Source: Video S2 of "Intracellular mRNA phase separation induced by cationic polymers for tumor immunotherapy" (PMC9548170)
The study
The authors add cationic polymers (PEI and two amine-modified dextrans, cDex and DETA-Dex) to 4T1 mouse breast cancer cells, and test what the polymers do to RNA in the cell, to gene expression and to tumours in mice.

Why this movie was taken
It is one of three confocal movies, one per polymer; this one is cDex. The cells are presumably 4T1. A single field is shown with merged colours. In the paper, RNA is stained with SYTO RNAselect Green, the polymers carry Cy5, and lysosomes are labelled with LysoTracker Red. The movie has no colour key: green is probably RNA and red/orange probably lysosomes; white/grey may be Cy5-cDex and blue a nuclear stain, but these are not confirmed. A red arrow marks a spot chosen by the authors. Scale bar 5 µm. There are 44 frames; the interval, total time and polymer dose for this movie are not stated, and no clock is printed.

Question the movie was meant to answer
How do the RNA and polymer signals in the cells change over time with cDex, and how do they relate to the lysosomes?

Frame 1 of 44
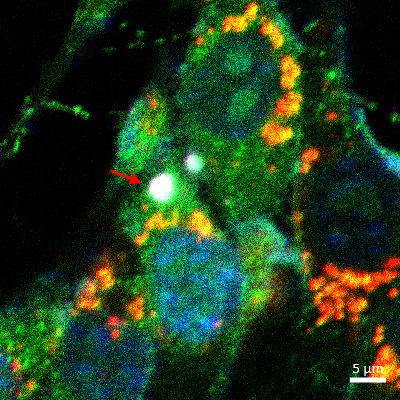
These are tightly packed cells, presumably 4T1 carcinoma cells, that still look structurally intact and already carry dense deposits that probably contain cDex. RNA is normally made in the nucleus, with ribosomal RNA produced in nucleoli, and most of it works in the cytoplasm as ribosomes and messages. The probable SYTO RNA signal fits this: it is grainy through the cytoplasm, and in the upper cell it brightens in two rounded bodies inside the nucleus, likely nucleoli. Lysosomes, probably the LysoTracker signal, cluster against the nuclei, and their bright staining suggests they remain acidic. Many also overlap the RNA channel, which could mean RNA delivered for degradation, or merely dye spillover.

Cationic polymers usually enter by endocytosis and can bind RNA's negatively charged phosphates if they reach the cytosol. The experiment asks whether cDex does this, or stays in lysosomes. The gaps between cells show no free polymer yet, so these deposits formed earlier.

The arrowed body, nearly 4 µm across, lies in or over RNA-rich cytoplasm, apart from the nearest lysosome cluster; a smaller neighbour sits at a cell–cell border. Both are strong in the RNA channel, and the less saturated neighbour combines it with polymer-like signal without extra LysoTracker. The companion movies are titled as formation and degradation of polymer–RNA droplets, so the arrow probably marks such a droplet, though polymer aggregates in large endosomes, or stuck to the surface, are also possible. Saturation still hides whether the arrowed body holds LysoTracker.

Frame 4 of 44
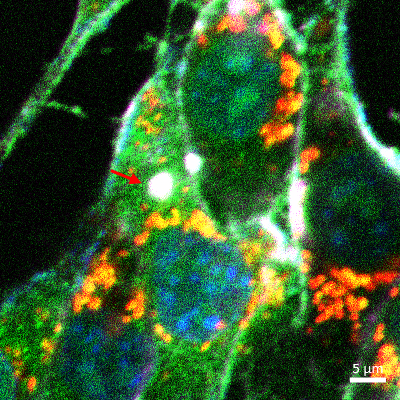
The cells are probably being coated with newly arriving cDex: polymer-like signal lifts faintly along their borders at frame 3 and surges at frame 4, brightest in the narrow contacts between neighbours, while a weak haze of it starts in the cell-free gaps. Polycations bind the negatively charged glycocalyx; in breast cancer cells a polycationic peptide bound heparan sulphate at the membrane before entering endosomes (PMC7663799). The rim also gains signal in the probable RNA channel, so polymer holding RNA or dye at the surface, or spillover, is possible. Polymer-like signal also doubles diffusely within the cell bearing the arrowed body, from entry or from coated membrane above or below.

The cells' RNA signal changes in opposite directions. The upper cell's cytoplasm loses over a third, starting before the coat forms, while the lower central cell's thin cytoplasm brightens about fourfold. With newly sharp borders and lysosomes, this suggests a shift in focus or cell height rather than RNA loss. Lysosomes stay bright and clustered, with no sign of widespread rupture; at the upper cell's pole some overlap the new signal, probably surface polymer above or beside them.

The arrowed body keeps its size. Its border neighbour brightens in polymer-like signal as the coat forms, so it may be collecting polymer. Both predate the coating, so they may be earlier polymer–RNA deposits or unrelated debris.

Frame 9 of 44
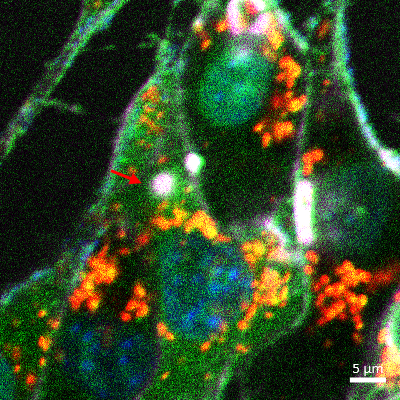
The cells appear to hold most cDex at their surface. The probable polymer signal in the narrow contact between the upper and right-hand cells fills out into a solid band about 9 µm long, whereas the thinner free borders dim. Polymer may be collecting where two charged membranes face each other. A diffuse signal inside the right-hand cell beside this band grows about fourfold. This could be early entry, but it falls off steadily away from the band, so out-of-plane membrane is as likely.

The cell bearing the arrowed body loses nearly half its cytoplasmic RNA signal. In the last frame, however, the RNA channel drops by about a fifth almost everywhere, cell-free gaps included, while the other labels barely change, so part of the loss is not cellular.

The upper cell's nucleus narrows from about 13 to 10 µm across, with smoother, stronger RNA-channel signal and less distinct nucleoli, while its cytoplasm darkens further. Stress-induced condensation could do this, but so could a section moving toward the nuclear cap; the other nuclei shrink far less.

Lysosomes remain bright and clustered, so widespread loss of acidity or rupture is not evident. At the upper cell's pole, the polymer patch opens into a ring around LysoTracker signal, perhaps a large endosome or folded membrane. The arrowed body becomes slightly smaller and dimmer, without visible dispersal.

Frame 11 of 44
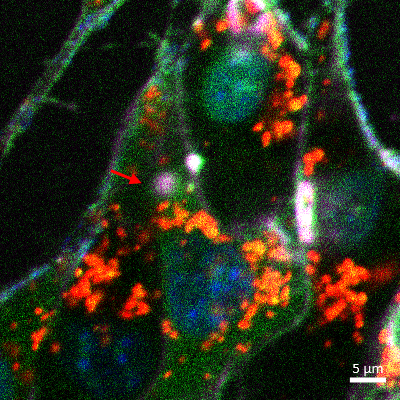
The cells abruptly lose probable RNA signal, but most of the fall is shared by the whole field. Between frames 9 and 10 the RNA channel drops by about a third and polymer-like signal by about a quarter in cells, borders and cell-free gaps alike, while LysoTracker and nuclear stain barely change. The PEI companion movie contains a similar one-frame RNA-channel step, so a change in detection is likely, and loss of free dye or polymer from the medium is possible. Lysosomes lose RNA-channel overlap in proportion to their surroundings, so neither RNA cargo nor spillover is excluded.

The cell bearing the arrowed body dims more than the field, to under half in its cytoplasm. cDex displacing SYTO from RNA, or RNA loss, could add to this, but so could focus drift: the upper nucleus narrows further, to about 8 µm, and the right-hand nucleus now shrinks too, favouring a section nearing nuclear caps over condensation of one nucleus.

The arrowed body fades and looks smaller, about 2.7 µm, and is no longer saturated. It carries polymer-like and RNA-channel signal with almost no LysoTracker, which argues against an acidic endolysosome and fits a polymer–RNA condensate or a surface aggregate. Its border neighbour stays bright. Spreading into the cytosol is not visible. Bright lysosomes still argue against widespread rupture, and the contact band keeps most of its signal, so bulk cDex entry is not shown.

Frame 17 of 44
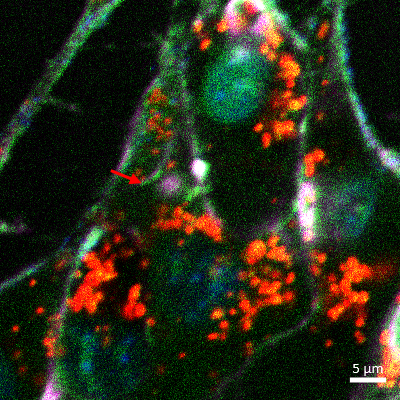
The lower central cell loses most of its probable RNA signal in cytoplasm, and some in the nucleus, mainly in the second half of this interval, while the upper nucleus keeps its signal and size. Uniform bleaching therefore explains little of it. cDex displacing SYTO from RNA, or RNA loss, remain possible, but this cell's nuclear stain also halves, its nuclear profile shrinks and new membrane edges sharpen, including a curved one beside the arrowed body, so changing cell height or focus probably contributes.

This cell's lysosomes stay bright in LysoTracker while their clump loosens into separate rounded bodies. Their RNA-channel overlap falls only in step with the surrounding cytoplasm, so it is not a sign of selective loss. Widespread rupture is unlikely, though slow leakage would be hard to see.

cDex still appears mostly at the surface: the contact band thins and becomes patchy without matching gain inside the right-hand cell. A left-hand border abruptly gains a streak rich in both RNA-channel and polymer-like signal, perhaps a membrane fold.

The arrowed body rebrightens at frame 13, then dims. The cytoplasm around it brightens and dims with it, which points to a brief change of focus, so its earlier fading need not have been irreversible loss of dye or polymer.

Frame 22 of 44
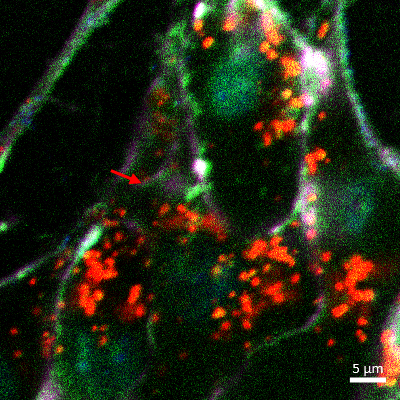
The cells appear to gain new cDex deposits abruptly at their borders. Where the upper cell meets its right-hand neighbour, beside the upper cell's column of lysosomes, polymer-like signal appears over the last two frames and grows into a bright patch about 4 by 7 µm; RNA-channel signal rises in it at the same time. A smaller one appears near the upper cell's pole. Such sudden arrival probably reflects polymer aggregates landing, or coated membrane bulging into the section, rather than endocytosis. At frame 21 a polymer-like fleck also crosses the cell-free space beyond the right-hand cell for a single frame without RNA-channel signal, so loose aggregates are in the medium and polymer alone does not spill into the RNA channel. The older contact band dims and breaks up, so polymer may also be redistributing.

One lysosome touching the new patch takes on polymer signal while keeping LysoTracker. This could be early delivery, but overlying surface polymer would look the same. Other lysosomes remain bright and discrete, so widespread rupture is still not evident.

The upper nucleus, previously stable, narrows again to about 7 µm and dims, with the arrowed body blurring into haze. Focus drift probably contributes to both; RNA loss and dispersal of the body remain unproven.

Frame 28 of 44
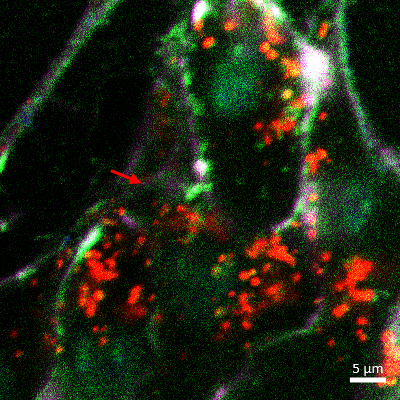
The cells settle into a near-steady state: no new deposit arrives as abruptly as before, and cDex remains concentrated at the cell surface. The large patch beside the upper cell's lysosome column fills in to a more uniform, saturated mass without spreading outward. Polymer is probably still packing onto it, although membrane moving into the section would look similar. The diffuse polymer-like signal inside the right-hand cell persists but does not grow to match.

Lysosomes keep their LysoTracker signal and nearly their positions, so each can be followed. They show neither rupture nor obvious transport toward the polymer, though the unknown frame interval prevents judging their mobility. A few in the lower central cell dim, along with its nuclear stain, which fits continued focus drift or slow dye loss.

A short rod beside the bright border deposit is saturated in the RNA channel with much weaker polymer-like signal. Because the earlier polymer fleck had no RNA-channel signal, spillover does not explain such surface RNA signal. The rod could be extracellular RNA, debris or dye-binding membrane. The arrowed body remains only haze, with no recovery like its earlier one.

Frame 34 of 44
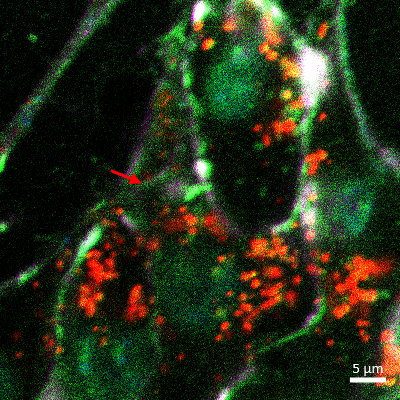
The cells regain some probable RNA signal rather than losing more. The nucleoli of the right-hand and lower-left nuclei stand out again, and the upper nucleus brightens and broadens slightly, mostly within the first three frames before levelling off. The nuclear stain returns at the same time and nuclear profiles widen in all four nuclei. Such a coordinated return across separate cells, with sharper membranes, fits a small focus or cell-height change better than new RNA synthesis. It weakens my earlier suggestion of slow dye loss, and means at least part of the earlier fading was not RNA destruction.

In the lower central cell, blurred LysoTracker patches resolve into separate lysosomes, so that haze was probably out-of-plane lysosomes rather than leaked dye. Several also regain RNA-channel overlap, which could be RNA cargo or spillover.

cDex stays mainly at the surface, with the large deposit still compact. In the old contact band, a lysosome-sized body brightens in polymer-like signal while retaining LysoTracker, possibly an endolysosome holding cDex, although overlying membrane could mimic this. At the arrow, a thin border sharpens, and a soft polymer-like spot beside it, where the body had drifted, nearly doubles along with the surrounding cytoplasm. Some of the arrowed body may therefore persist out of focus, although its former brightness does not return.

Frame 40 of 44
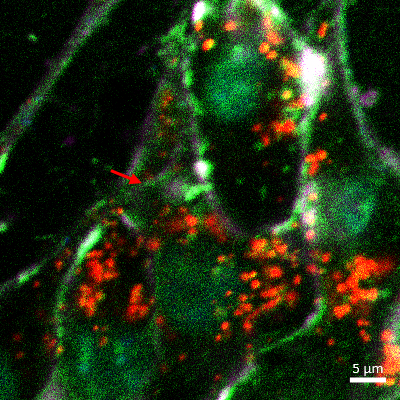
The right-hand cell probably catches a cDex aggregate from outside. A particle about 2.5 µm across, with polymer-like signal but no detectable RNA-channel signal, appears beside that cell's outer border at frame 35. One frame later it has moved 1 to 2 µm, touches the cell and carries RNA-channel signal about as strong as its polymer signal; it then holds its place, and the adjoining membrane gains a small patch of polymer. Electrostatic binding to the glycocalyx would explain this arrest, but the particle remains distinct and shows no entry.

The particle therefore seems to arrive without RNA and to gain RNA or SYTO on contact with the cell. Polymer capturing RNA or dye held at the cell surface would explain this, although moving deeper into focus could also strengthen its RNA signal. Shed membrane or debris carrying polymer is also possible.

Elsewhere the cells stay nearly unchanged. Nuclear RNA signal holds after its return, without progressive loss; lysosomes keep LysoTracker and their positions, and the dual-labelled bodies in the old contact band persist. The diffuse polymer-like signal inside the right-hand cell neither grows nor spreads, and the soft spot left near the arrow stays faint.

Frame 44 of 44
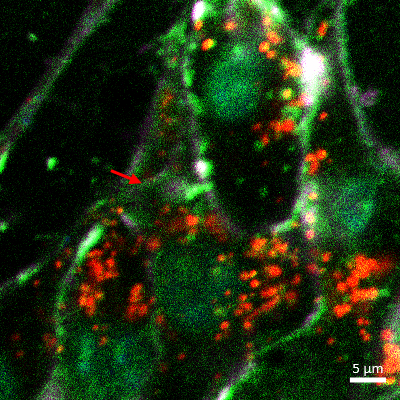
The cells end the movie close to steady, with one new deposit. A body about 1.5 µm across, saturated in the probable RNA channel with weaker polymer-like signal, appears within one frame in the cell-free gap beside the arrowed border, then holds its position. It may be a cDex particle carrying RNA or SYTO that settled from the medium: a faint polymer-like spot about 4 µm away, without RNA-channel signal, vanishes as it appears. If they are the same particle, it gained RNA or dye within one frame, as the one on the right-hand cell did; a separate RNA-bearing fragment, or a vesicle moving into focus, is equally possible.

The aggregate on the right-hand cell stays at its border and keeps both polymer-like and RNA-channel signal, supporting adhesion without visible uptake. Nuclei keep their RNA signal, and lysosomes remain bright and discrete. Within this movie, cDex stays mainly at surfaces, with a diffuse signal in the right-hand cell and possible lysosomal overlap; neither widespread lysosomal rupture nor RNA destruction is demonstrated. The arrowed body is reduced to a faint polymer-like spot, and the cause remains unexplained.

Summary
Cationic cDex should bind the anionic cell surface, enter mainly by endocytosis and, if it reaches the cytosol, bind RNA. Dye identities are inferred, and time is known only in frames. At frame 1, the presumed 4T1 cells have RNA-rich cytoplasm, nucleolus-like bodies, juxtanuclear lysosomes and two dense deposits. From frame 3, and strongly by frame 4, polymer-like signal coats their borders; by frame 9 it fills a narrow cell–cell contact. The upper cell's cytoplasm is already RNA-poor by then, while its nucleus brightens. RNA-channel signal drops abruptly over frames 8–10, mostly field-wide, cell-free gaps included; the lower central cell dims further by frame 17. A large border deposit appears around frames 21–22, then fills in without spreading. Some nuclear signal recovers by frame 34, probably through refocusing, but cytoplasm stays mostly dim to frame 44. Lysosomes keep LysoTracker, arguing against widespread rupture. The arrowed body, polymer- and RNA-channel-positive with almost no LysoTracker once unsaturated, blurs by frame 22 and brightens only faintly with refocusing; dispersal and focus change remain indistinguishable. Later particles arrive around frames 35–44.

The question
The movie answers partly. Cytoplasmic RNA signal falls between frames 1 and 22 and largely stays low through frame 44, whereas nuclei retain or regain some signal. Much of the fall is a step at frames 8–10 shared with cell-free space, so a detection change is likely; RNA loss, SYTO displacement by cDex, bleaching and focus or cell-shape change could each add. Polymer-like signal is mainly at borders, growing in patches at frames 9, 22 and 34. A diffuse signal inside the right-hand cell rises by frame 9 and persists, from entry or out-of-plane membrane. Most lysosomes show no obvious polymer; a few beside polymer-rich contacts overlap it (frames 22–44), so limited delivery is possible. Lysosomal escape is not shown, though slow leakage cannot be excluded. The authors' companion titles describe formation and degradation of polymer–RNA droplets; here the arrowed body fades, but its formation precedes the movie and degradation is not separable from defocus. Separate channels, z-stacks and an untreated control are needed.

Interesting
First, the upper cell's cytoplasm darkens by frame 9 while its nucleus brightens. Cytoplasm also dims and nuclei later brighten in the PEI companion movie. Cytoplasmic RNA may be masked or lost, dye may move to the nucleus, or the section may shift; here dimming starts before the coat forms. The contrast is clear, its cause uncertain. Test with z-stacks, poly(A) and rRNA FISH, and cDex–RNA–SYTO binding assays.

Second, the lower central cell's lysosome clumps separate into discrete bodies between frames 9 and 22, persisting to frame 44. Altered microtubule transport, swelling or a changed optical section could explain this. I have low to moderate confidence. Test by 3D tracking with LAMP1, a pH-independent membrane marker, with and without cDex.

Third, polymer particles seem to acquire RNA-channel signal at the cell. A fleck at frame 21 and the particle at frame 35 show none, yet one frame later, touching the right-hand cell, the particle's RNA signal about equals its polymer signal. Polymer may capture surface or leaked RNA, or free SYTO; focus could contribute. The change is clear in one particle, its cause uncertain. Test with RNase, single-dye controls and cell-free polymer plus SYTO.

